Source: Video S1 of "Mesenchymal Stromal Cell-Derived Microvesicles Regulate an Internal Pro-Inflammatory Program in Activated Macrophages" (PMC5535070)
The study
The authors collect microvesicles released by mesenchymal stromal cells grown from mouse (C57BL/6) fat, and test what they do to inflammatory macrophages, in culture and in a mouse model of peritonitis.

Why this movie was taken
It is live imaging of vesicles and macrophages together. The macrophages were grown from mouse bone marrow and activated to the inflammatory M1 state with IFN-γ and LPS. Vesicles were pre-labelled with the red membrane dye PKH26 and given as a single dose (4.19 × 10⁹ particles) to a macrophage monolayer. Red is PKH26; the grey image appears to be transmitted light and shows the unlabelled cells. Single panel, Zeiss LSM 880 laser scanning microscope. Images and videos were acquired during 4 h; the frame interval and the exact span of this movie are not given, and no clock is visible in the frames supplied. Scale bar 50 µm. Another movie in the set shows the dye without vesicles as a control.

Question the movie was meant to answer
Do the labelled vesicles interact with the macrophages and, if so, where is the red signal found over time?

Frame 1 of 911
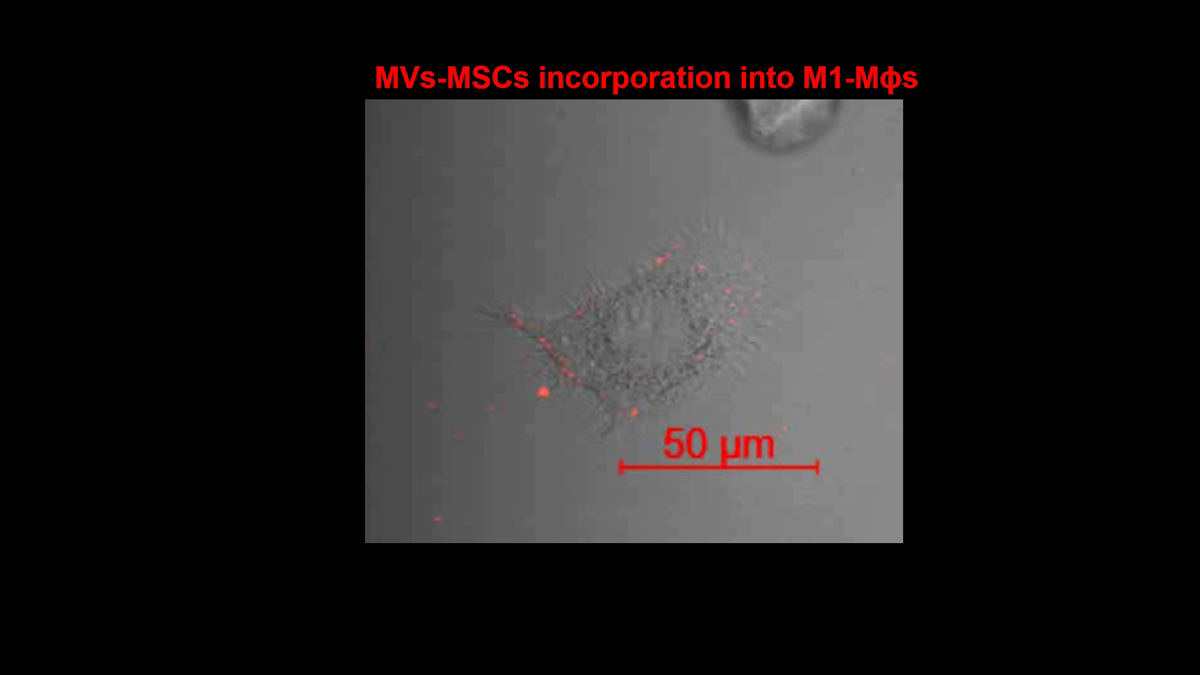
An M1 macrophage has already gathered MSC microvesicles around its margin, which is the starting point for asking whether it will internalise them. The cell is widely spread, with a granular, organelle-rich cytoplasm around a smoother central region that is probably the nucleus, and its thin border bristles with fine projections, either filopodia or retraction fibres. A second, rounded cell, perhaps loosely attached or dying, lies at the edge of the field.

Macrophages are professional phagocytes. In other work they bind vesicles through surface receptors, engulf them by phagocytosis, macropinocytosis or endocytosis, and carry them along microtubules toward perinuclear lysosomes; membrane fusion is an alternative. Their cargo could then alter inflammatory behaviour, but this movie tests only contact and location.

PKH26 puncta line the elongated process and adjoining cell edge and dot the thin lamella on the opposite side, while the granular centre has few. Others lie off the cell, either adrift in the medium or resting on the substrate, which a single frame cannot tell. This pattern fits binding or very early uptake, though one view cannot separate vesicles on the membrane from those just beneath it. The larger spots are probably vesicle clusters, but PKH26 can also form dye and dye-protein particles that cells take up like labelled vesicles (PMC12087298), hence the dye-only control. Inward movement and perinuclear accumulation would favour uptake.

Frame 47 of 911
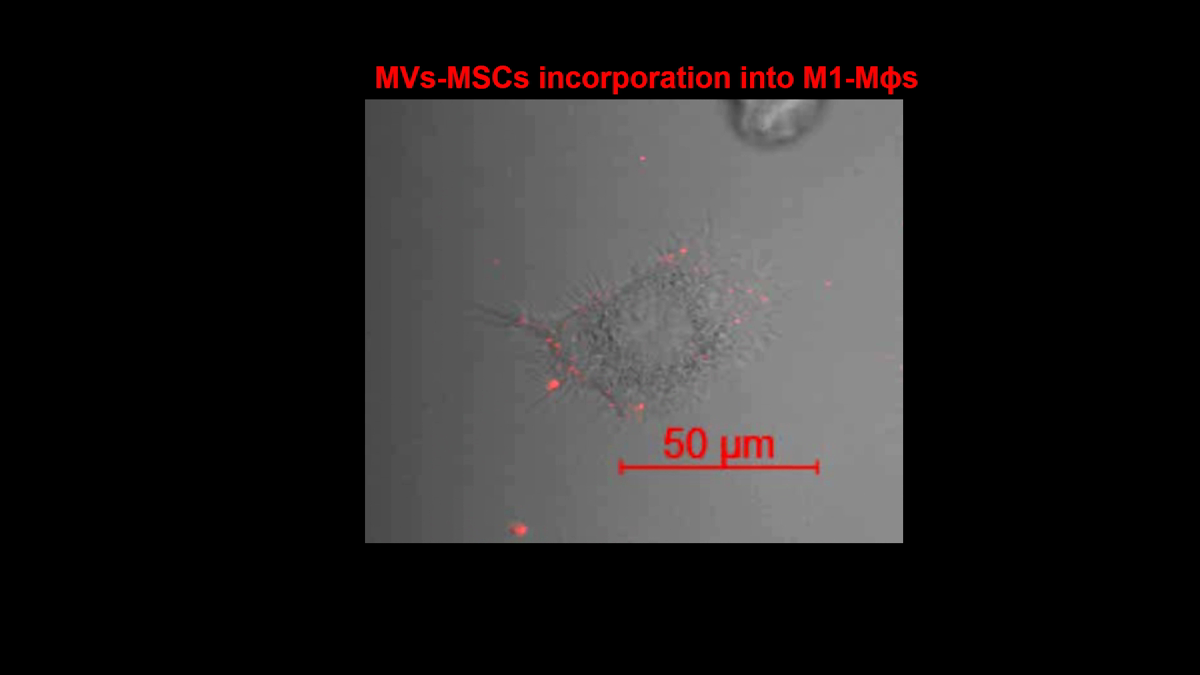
The macrophage is drawing in its vesicle-bearing margin while holding on to a large PKH26-labelled cluster beside it. The cluster moves steadily about 3 µm toward the cell body. Much of that shift is shared with the retracting edge, but the gap between the two also narrows slightly. A fine projection runs through the cluster and out beyond it, so the cell is probably holding it on a filopodium or retraction fibre. Actin retrograde flow or filopodial shortening could reel it in, as macrophages do with other particles, though passive dragging would look similar.

Off the cell, small PKH26 spots come and go or change place between frames, so most are probably free vesicles or aggregates drifting in the medium. One large aggregate drifts in near the field border and then stops, probably stuck to the substrate. Spots on the cell persist along the process and lamella, which supports real attachment. The perinuclear region still gains no clear signal, so this is capture, with internalisation not yet shown.

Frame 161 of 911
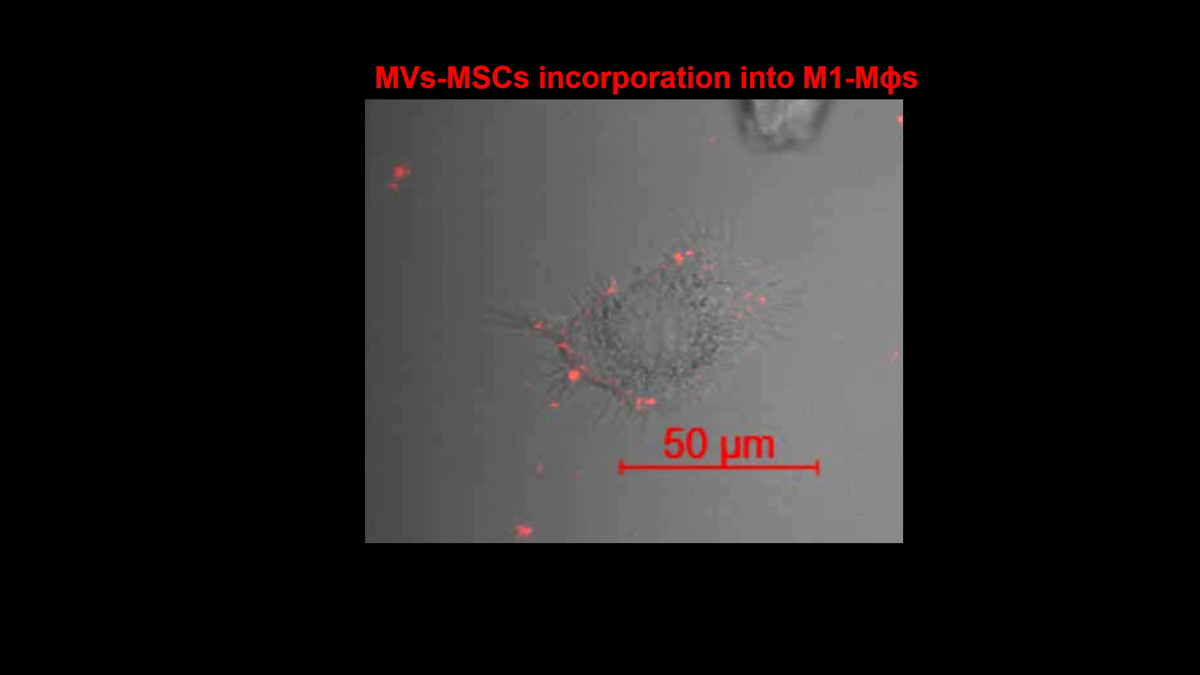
The macrophage has now brought the large PKH26-labelled cluster from its projection to its body edge, completing the capture begun earlier. The cluster travels about 5 µm relative to an aggregate stuck off the cell, while the margin behind it moves less, so most of the gap closes, largely by the middle of the interval. The stuck aggregate itself shifts only about 1 µm in the field, so stage drift cannot explain this. Shared retraction alone does not fit either, which makes active reeling by filopodial shortening or actin retrograde flow more likely, though still inferred.

The left process also shortens, carrying its attached vesicles inward by about 3 µm. Meanwhile the margin gathers more label, with stronger clusters at the lower corner and upper edge and a new one along the upper-left border; labelled area over the cell about doubles. Freshly arriving particles probably supply these, as bright ones appear in the surrounding medium, but local clustering could contribute.

The perinuclear region remains nearly free of PKH26, so engulfment and inward transport are still unproven. The neighbouring cell changes shape, making my suggestion that it was dying less secure.

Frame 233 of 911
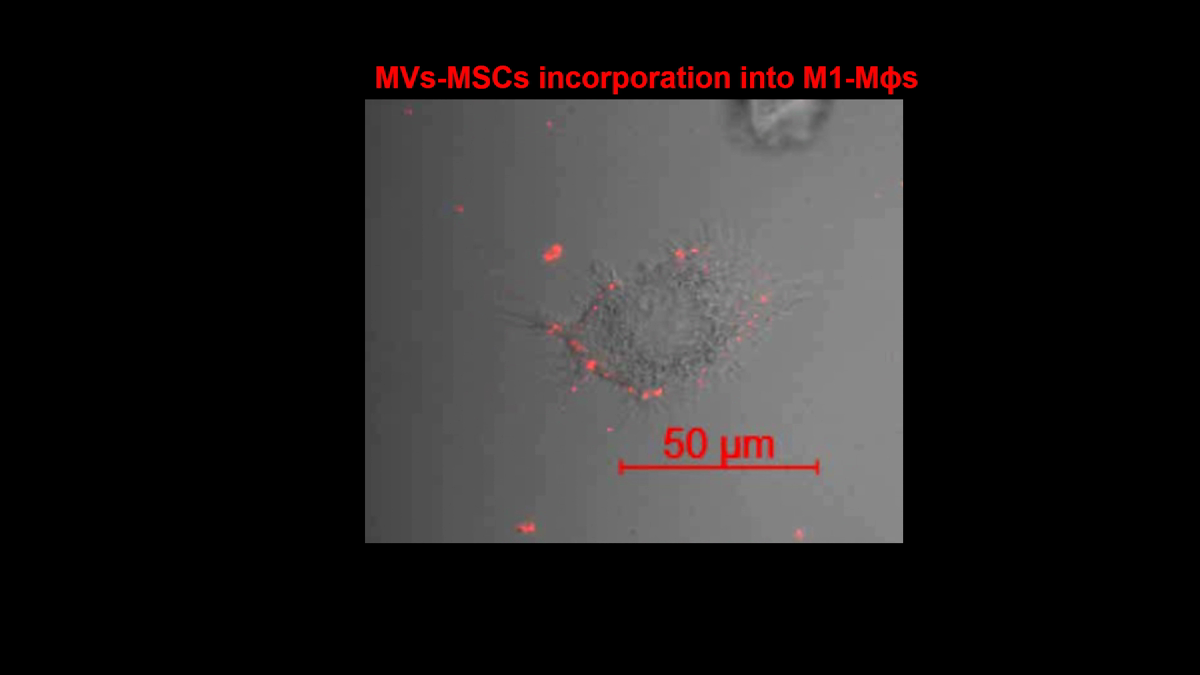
The macrophage is pulling in its left and lower margins, and the bound MSC vesicles ride along. Relative to an aggregate stuck to the substrate, PKH26 clusters on the left process and the large captured cluster move inward about 3–4 µm, and those at the lower corner about 2 µm, while label on the upper and right edges hardly shifts. This one-sided retraction, with fine fibres left trailing, probably reflects actomyosin contraction. It also means that inward movement alone no longer argues for uptake, because the vesicles and the edge travel together.

A smaller particle out among the projections moves about 5 µm inward and slightly closes on the large cluster, so reeling along a filopodium may be repeating here.

A vesicle or dye aggregate several micrometres across drifts more than 40 µm toward the cell, turning as it comes. It has not visibly touched a projection, so medium flow is likelier than cellular pull.

PKH26 still stays peripheral, with little perinuclear signal, so internalisation remains unproven.

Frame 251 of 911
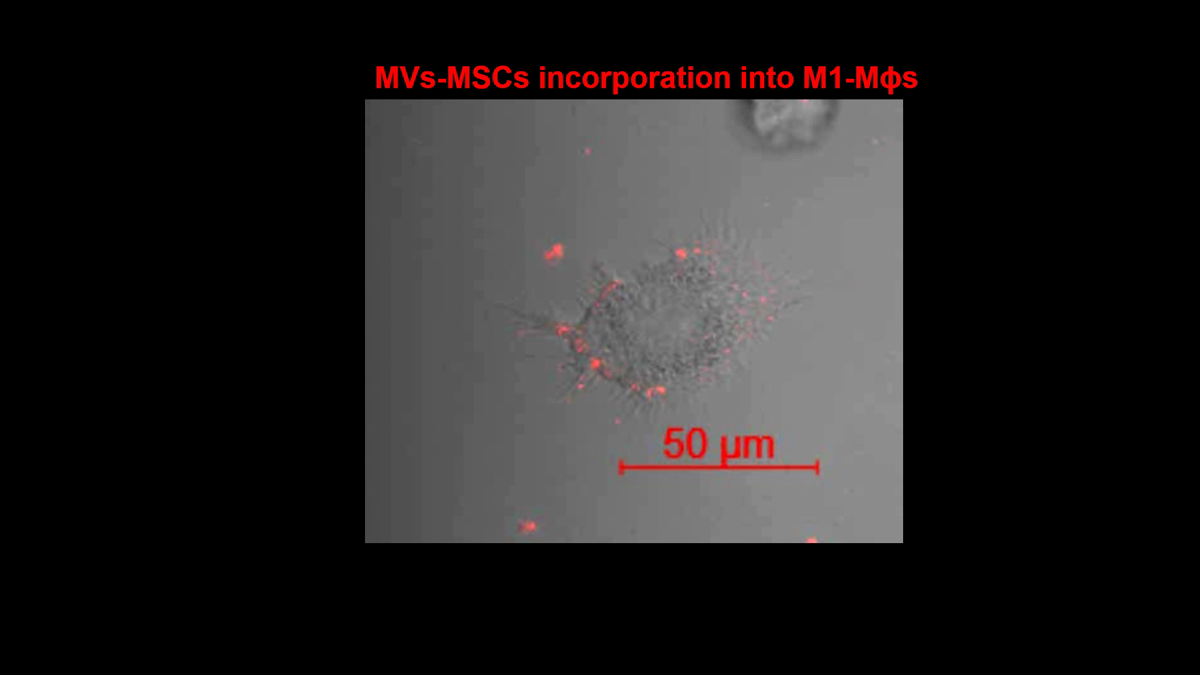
The macrophage is coating its upper-left border more continuously with PKH26-labelled membrane. A few separate puncta there become a nearly unbroken line by mid-interval, and the line then persists, so this is more than flicker. More vesicles probably bound this edge, or bound ones spread along it. Dye passing into the plasma membrane by fusion or transfer could also draw a line, and so could a ruffle seen edge-on, so the pattern alone does not show incorporation.

The left and lower margins keep retracting gently, carrying their clusters about 1–2 µm inward. A small particle beyond the lower corner moves nearly 3 µm and gains on the edge, which supports reeling along a fine projection.

The large aggregate that had drifted toward the cell now stays put while changing outline. It has probably settled or snagged on something, and that stillness weakens any case for cellular pull on it.

The perinuclear region still lacks a persistent PKH26 signal.

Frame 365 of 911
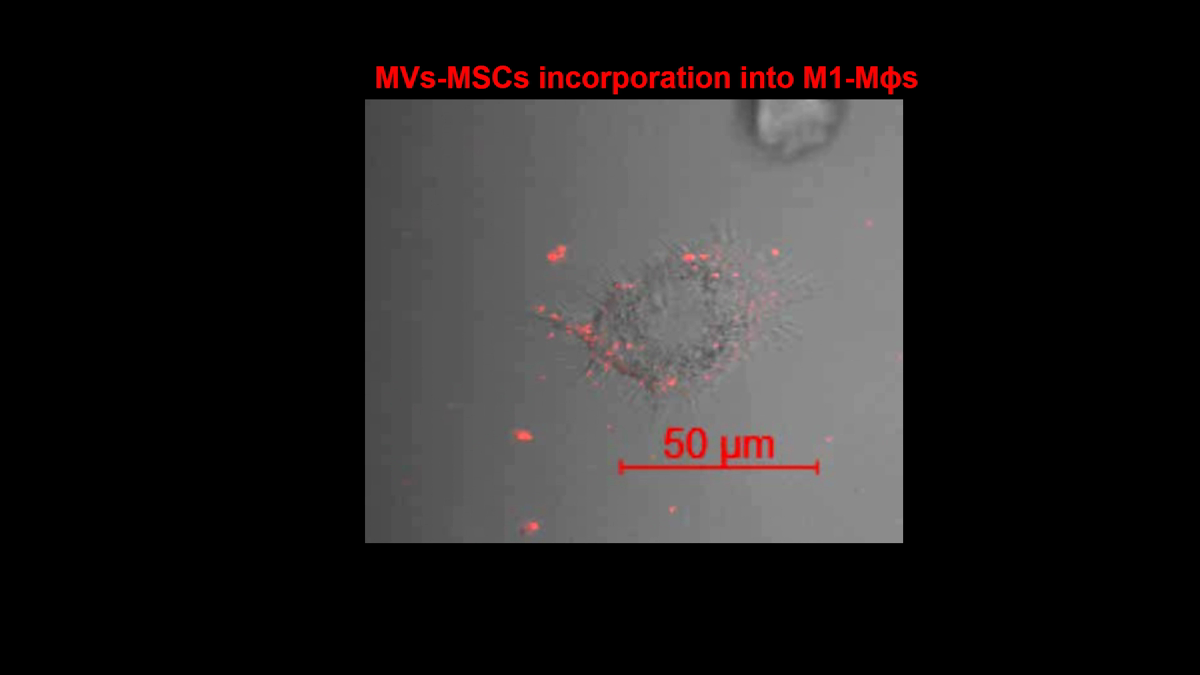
The macrophage is now probably beginning to internalise vesicle label, because PKH26 appears inside the cell edge for the first time and stays there. Faint puncta come up over the granular cytoplasm near the lower-left margin before the large captured cluster has changed, then brighten and shift a few micrometres inward, so they probably did not come from it. Delivery of smaller vesicles into endosomes would fit, as would particles on the upper cell surface, which this view cannot exclude.

The large cluster stays compact at the margin early on, then around mid-interval splits into two or three pieces, one of which ends a few micrometres inside the border. Piecemeal engulfment is possible, though spreading over the surface would look similar. The small particle that was moving in among the projections also completes its journey, sliding along a visible fibre to the margin beside the cluster, which strengthens the case for reeling.

Some puncta also appear inside the upper edge, while the smooth central region stays clear, as expected if it is the nucleus. The labelled line on the upper-left border lasts through most of the interval, then thins to spots near its corner, which makes stable dye incorporation there less likely.

The left process meanwhile collects new vesicles towards its tip, so capture continues alongside probable uptake.

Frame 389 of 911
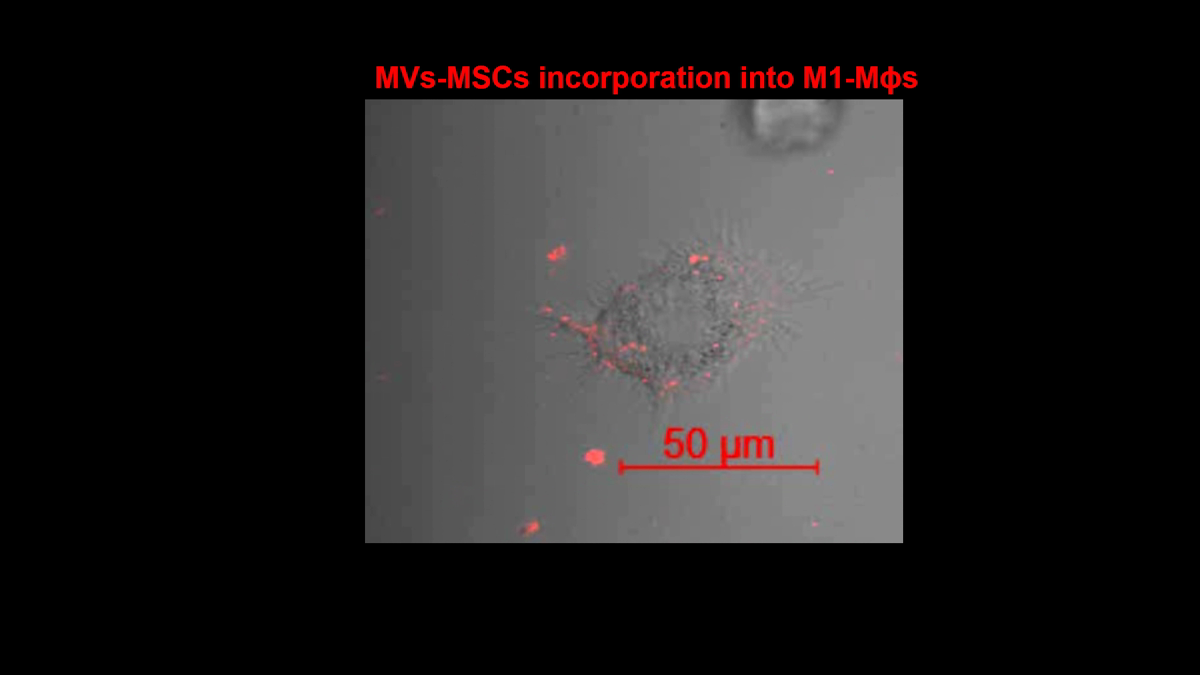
The macrophage appears to be consolidating the label it has gathered, with little sign of deeper transport. The PKH26 puncta over the lower-left granular cytoplasm persist and draw into a short chain. They shift about 1.5 µm inward, but the adjoining edge moves about as far, so this step adds no new evidence of inward trafficking. Their persistence still fits endosomes or phagosomes, which often cluster and fuse in macrophages, though patches on the upper surface could look the same.

At the upper edge, two bright puncta close most of the gap between them, as clustering or early fusion would produce. The left process shortens by about 2 µm, and its separate spots become a nearly continuous line toward the cell body, probably because retraction packs bound vesicles together.

A large free aggregate drifts about 19 µm, turning and passing below the cell without contact, while two other off-cell clusters stay fixed and are probably stuck down. Flow explains this better than cellular pull. The presumed nuclear region remains unlabelled.

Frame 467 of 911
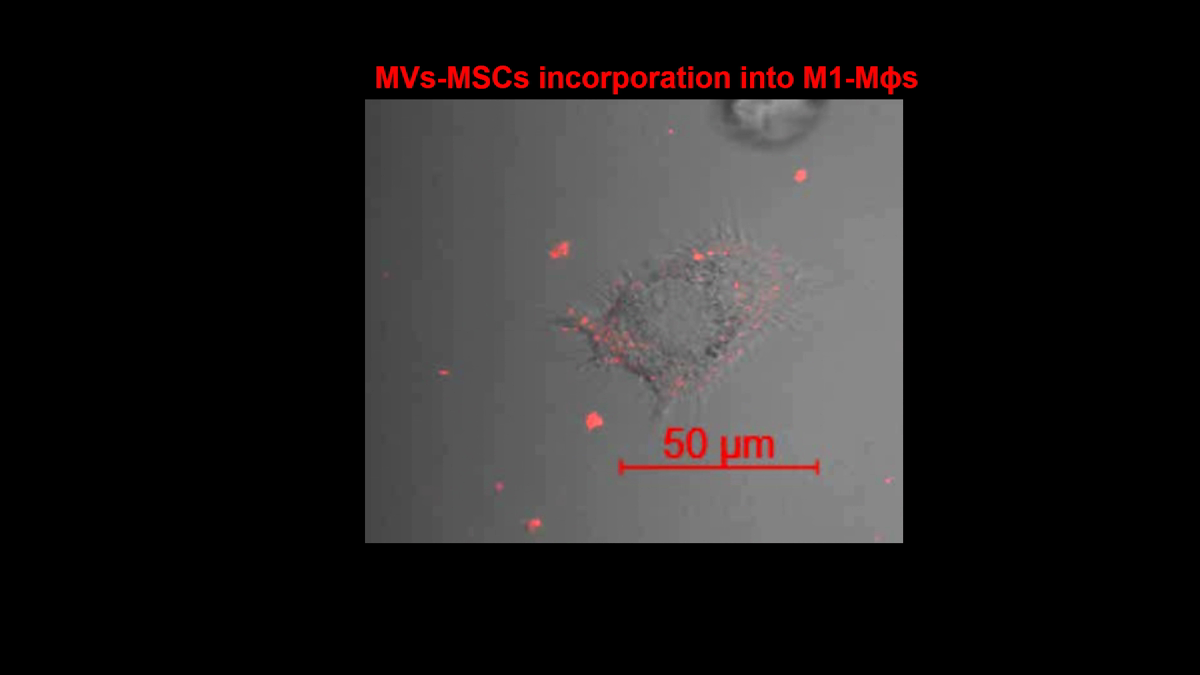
The macrophage is breaking up its marginal label into many small, dim puncta, and label begins to build on the far side of the cell. Near the left process, PKH26 that lined the margin gives way, mostly by mid-interval, to a field of separate puncta over the granular cytoplasm reaching toward the presumed nucleus, and the long-standing cluster at the lower corner disperses as well. The cell border there hardly moves, so retraction alone does not explain the change. Labelled area near the process falls by about a quarter, so this looks more like dispersal than fresh uptake. Sorting of label into small endosomes that move along microtubules would fit, although vesicles spreading on the upper surface or leaving focus could look similar. Aggregates stuck to the substrate keep their brightness, so bleaching or a change in the light does not explain it.

The process itself shortens by about 5 µm. The short chain disperses, and the paired spots at the upper edge touch and separate without clearly fusing.

Small, dim puncta multiply across the opposite lamella, where labelled area rises more than twofold. The large aggregate below the cell rests in place, then lifts: it moves about 10 µm while fading nearly to nothing, and sharpens again about 9 µm closer to the cell. It can be followed throughout, so it is the same one, probably carried by flow, since no projection visibly pulls it.

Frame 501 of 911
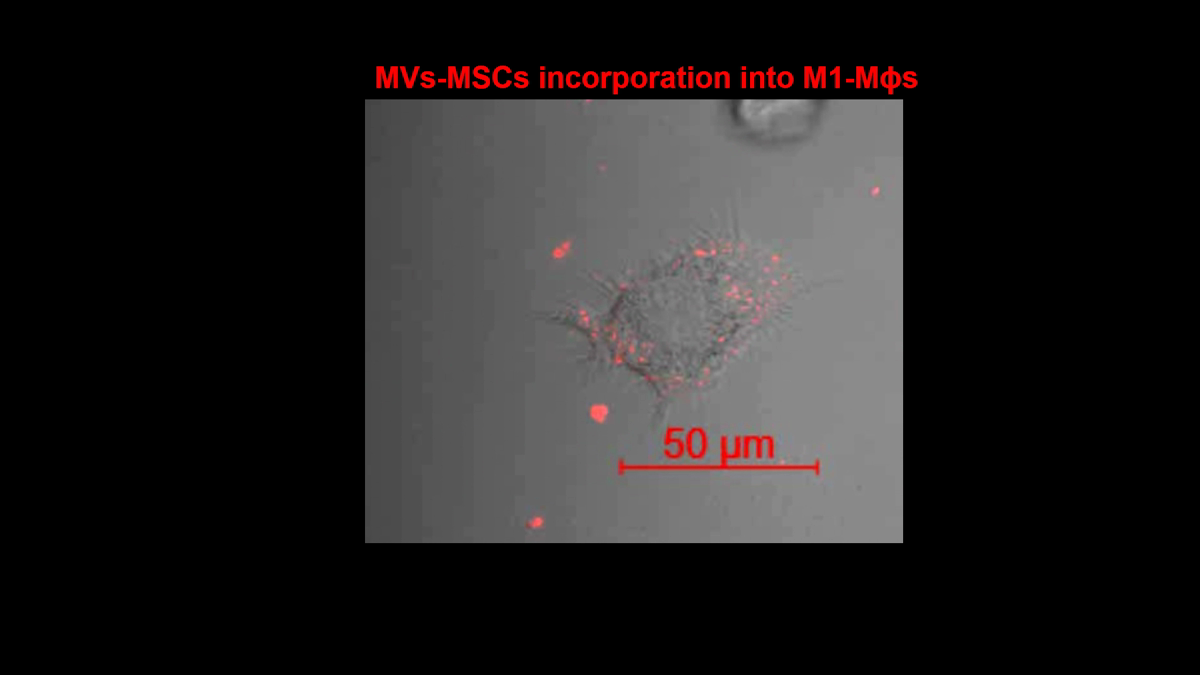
The macrophage is adding label to the lamella opposite its left process, so PKH26 now lies clearly on both sides of the presumed nucleus. Labelled area in that lamella rises by about two thirds. Distinct bright puncta come up among the faint ones, several gathered a few micrometres inside the border, next to the granular cytoplasm, while faint puncta do not become fewer. That argues for more label arriving over simple merging of what was there. Binding and uptake of small vesicles at this edge would produce it, as would transport of label from elsewhere in the cell; a local focus change is less likely but not excluded, since aggregates stuck to the substrate keep their brightness.

Near the left process, puncta rearrange but stay over the granular cytoplasm throughout. This persistence modestly supports uptake over a passing surface display, yet they come no closer to the nuclear region, which remains clear.

Fine projections reach out further from the left process and the upper and right edges, so the cell is probably still probing its surroundings.

The large aggregate below the cell rounds up and wavers within about 2 µm without a steady approach, so the frames still show no clear pull on it.

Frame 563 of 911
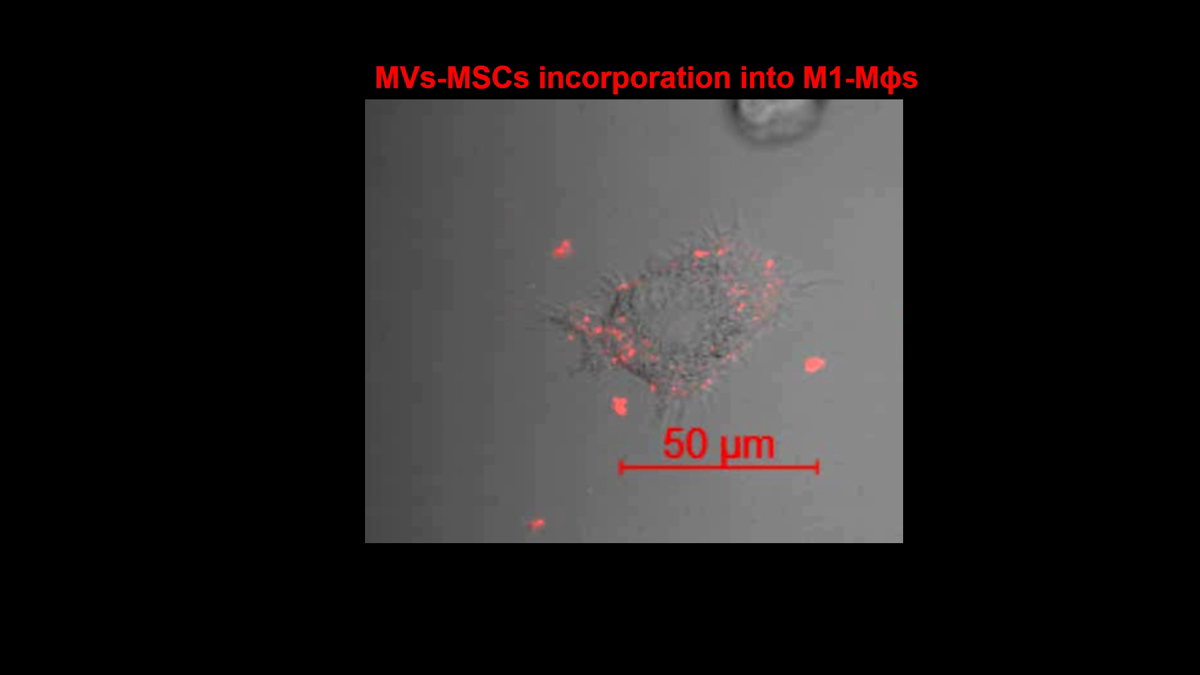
The macrophage goes on accumulating vesicle label in two separate pools without sending it visibly deeper. Near the left process, labelled area almost doubles and scattered PKH26 puncta draw into brighter, partly joined patches late in the interval, as clustering or fusing endosomes would. In the opposite lamella, labelled area grows by about half and bright spots become slightly more numerous, easing a little after a peak late in the interval; the label there stays granular. Aggregates stuck to the substrate keep their brightness, so the gain is not a change in imaging. Continued uptake is the simplest reading, though vesicles still on the surface would count equally. One bright spot at the upper edge barely moves, so it is probably held in place. Label regathers at the upper-left corner, and the presumed nuclear region stays clear.

The large aggregate below the cell now moves steadily, about 5–6 µm toward the lower projections, while two other off-cell clusters stay fixed. This revives the possibility of pull through an unresolved fibre, though slow drift remains plausible. Another aggregate arrives abruptly beside the cell and moves on about 6 µm without visible contact, more like free drift.

